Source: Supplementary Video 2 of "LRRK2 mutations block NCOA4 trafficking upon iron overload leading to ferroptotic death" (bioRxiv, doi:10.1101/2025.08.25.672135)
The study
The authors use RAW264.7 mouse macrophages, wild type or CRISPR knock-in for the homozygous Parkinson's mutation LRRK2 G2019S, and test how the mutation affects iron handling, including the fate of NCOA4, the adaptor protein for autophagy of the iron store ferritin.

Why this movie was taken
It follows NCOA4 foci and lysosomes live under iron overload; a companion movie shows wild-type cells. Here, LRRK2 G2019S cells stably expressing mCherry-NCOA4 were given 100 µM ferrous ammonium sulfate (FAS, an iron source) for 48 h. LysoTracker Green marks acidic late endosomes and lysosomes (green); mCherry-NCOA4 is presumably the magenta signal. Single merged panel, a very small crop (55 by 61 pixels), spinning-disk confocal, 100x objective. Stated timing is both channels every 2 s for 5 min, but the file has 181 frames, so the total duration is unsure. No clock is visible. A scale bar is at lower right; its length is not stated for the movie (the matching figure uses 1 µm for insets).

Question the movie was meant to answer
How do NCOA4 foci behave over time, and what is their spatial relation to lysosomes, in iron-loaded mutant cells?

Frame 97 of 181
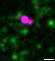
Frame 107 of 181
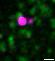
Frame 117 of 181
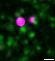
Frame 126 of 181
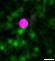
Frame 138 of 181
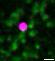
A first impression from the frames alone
Middle NCOA4 focus passes through a graded sequence from NCOA4 alone to mixed signal to haze before it is lost: best candidate for a delivery event. Seen: the dim focus is mostly NCOA4 at 107. An acidic punctum abuts it at 109. At 114 it is half NCOA4, half mixed signal. At 117 it is a bright wedge grading from NCOA4 through overlap to LysoTracker. At 119 it looks split into an NCOA4 piece, a mixed streak and an acidic piece, and by 124-126 only a faint mixed haze is left. During its earlier disappearance (80-90) it blurred in place, without LysoTracker covering it, and came back. The notes treat the final loss mainly as paired defocus. The ordered change in composition and the apparent break-up would also fit partial or piecemeal transfer into an acidic compartment. Known: mCherry tolerates acid, so NCOA4 cargo should at first remain visible after entry. Inference: one small body may have been processed while the large one was not, which would qualify a simple 'not internalised' reading. Defocus of a docked pair is still the simpler alternative.

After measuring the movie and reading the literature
Vanishing NCOA4 spot: delivery to lysosome not shown
In one mutant macrophage, one small NCOA4 body next to an acidic vesicle flickers and then fades from view without the ordered sequence first described, so drifting out of the focal plane is the likelier reading and delivery into a lysosome is not shown.

The tests this claim needs, a z-stack, raw unclipped channels and a lysosomal membrane marker, do not exist for this movie, so the cause of the loss is untested. What follows concerns one condensate in one mutant cell.

The authors report that NCOA4 condensates in iron-loaded LRRK2 G2019S macrophages stay outside lysosomes. The first reader proposed that the middle of three condensates is delivered to an acidic vesicle at frames 107-128.

Seen: an acidic punctum sits on the condensate's outer side, and the NCOA4 signal ends as a faint mixed haze that does not recover. The haze contains NCOA4 above anything in LysoTracker-only pixels.

Not seen: an ordered loss. NCOA4 signal has no trend across 107-120 (rho -0.05). Seven of 24 frame steps between 105 and 128 are rises above 20%, against 1 of 39 earlier, and the supposed half-transferred frames 117-118 are close to the earlier intact level. The apparent second piece at 119 lies under the LysoTracker peak at a strength colour bleed can give; a one-frame tail on the other side is unexplained. Splits below about 6 pixels cannot be resolved.

Leaving the focal plane is the likelier reading, at about 60%. This condensate had already faded and returned at 80-93 without a lysosome covering it, the third condensate faded at 38-41 likewise, and stronger overlap with an acidic vesicle at 11-35 cost it no signal. Contact alone is therefore no sign of processing.

Several measurements weaken this. NCOA4 and LysoTracker levels fall together (rho 0.86, above all 46 placebo windows), but their frame-to-frame changes do not correlate (0.24, p 0.38). An acidic patch almost free of NCOA4 appears near the spot at 130-132; it may be the same lysosome, which would fit separation or delivery better than joint defocus. Widening with dimming holds at 107-121 but not clearly in the known reversible fade.

In the wild-type movie both foci followed also flicker in colour and brightness, and one re-emerges.

Fig 2D stops before this loss by eye, and the paper does not describe it. Piecemeal uptake of ferritin-NCOA4 condensates is already documented in HeLa cells, so nothing new is established. One by-product, also from one focus: docking at 11-35 sits poorly with 'did not associate' but not with 'not internalised'.

Verdict: contact and haze real; graded sequence absent; delivery unproven, about 1 in 10.

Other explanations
(i) Focus separates from the lysosome and leaves the plane alone, or slides or deforms laterally: about 25%. For: acid patch back at 130-132 without NCOA4; fast shape change. Against: no focus reappears elsewhere in the crop.
(ii) Delivery of the whole body, then loss of signal: about 8%. For: contact, more mixed colour, no return, the NCOA4-free acid patch at 130-132. Against: rebounds at 117-118 and 120; mCherry should survive acid at first (established knowledge); acid signal also falls at 123-128.
(iii) Piecemeal transfer or fragmentation: about 4%. For: wedge at 117-119, one-frame tail. Against: no monotonic loss, green-side lobe within bleed, shape reverts at 120. Splits under 6 px untested.
(iv) Codec or merge artefact alone: about 3%. Can explain the second piece at 119, not the haze. Duplicate frames: none.

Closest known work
Nearest: PMC9452830 (Ohshima 2022, opened at passages): in HeLa, ferritin-NCOA4 condensates are sequestered piecemeal by LC3 membranes and incorporated into enlarged RAB5 Q79L endosomes, with 3D-CLEM. Same process as proposed; no LRRK2 mutation, different cell. Left as new: nothing established, only the untested possibility in one G2019S cell.
PMC13490738 (opened at passages): the published source; same movie and claim, event not described.
PMC10196804 (opened at passages): iron-induced insoluble NCOA4 condensates delivering ferritin to lysosomes; no such single-focus movie in the passages.
PMC7616637 (search listing only): piecemeal lysosomal removal of mitochondrial inner membrane, distant.

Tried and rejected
First automatic track lost the focus and was discarded; the re-track still jumps at 82-84 and 125-126, set by hand for fits. The co-variation argument from a check was partly set aside: it survives placebo windows but not differencing. Width as a defocus test failed its positive control. JPEG settings could not be recovered; the simulation assumes them. Residual M-G correlation after a Gaussian fit was uninformative (0.03-0.27). The two-peak test masked the lobe at 119 and lacks power below 6 px. Figure panels were matched by eye. Searches showed no live delivery of an NCOA4 focus in G2019S cells.

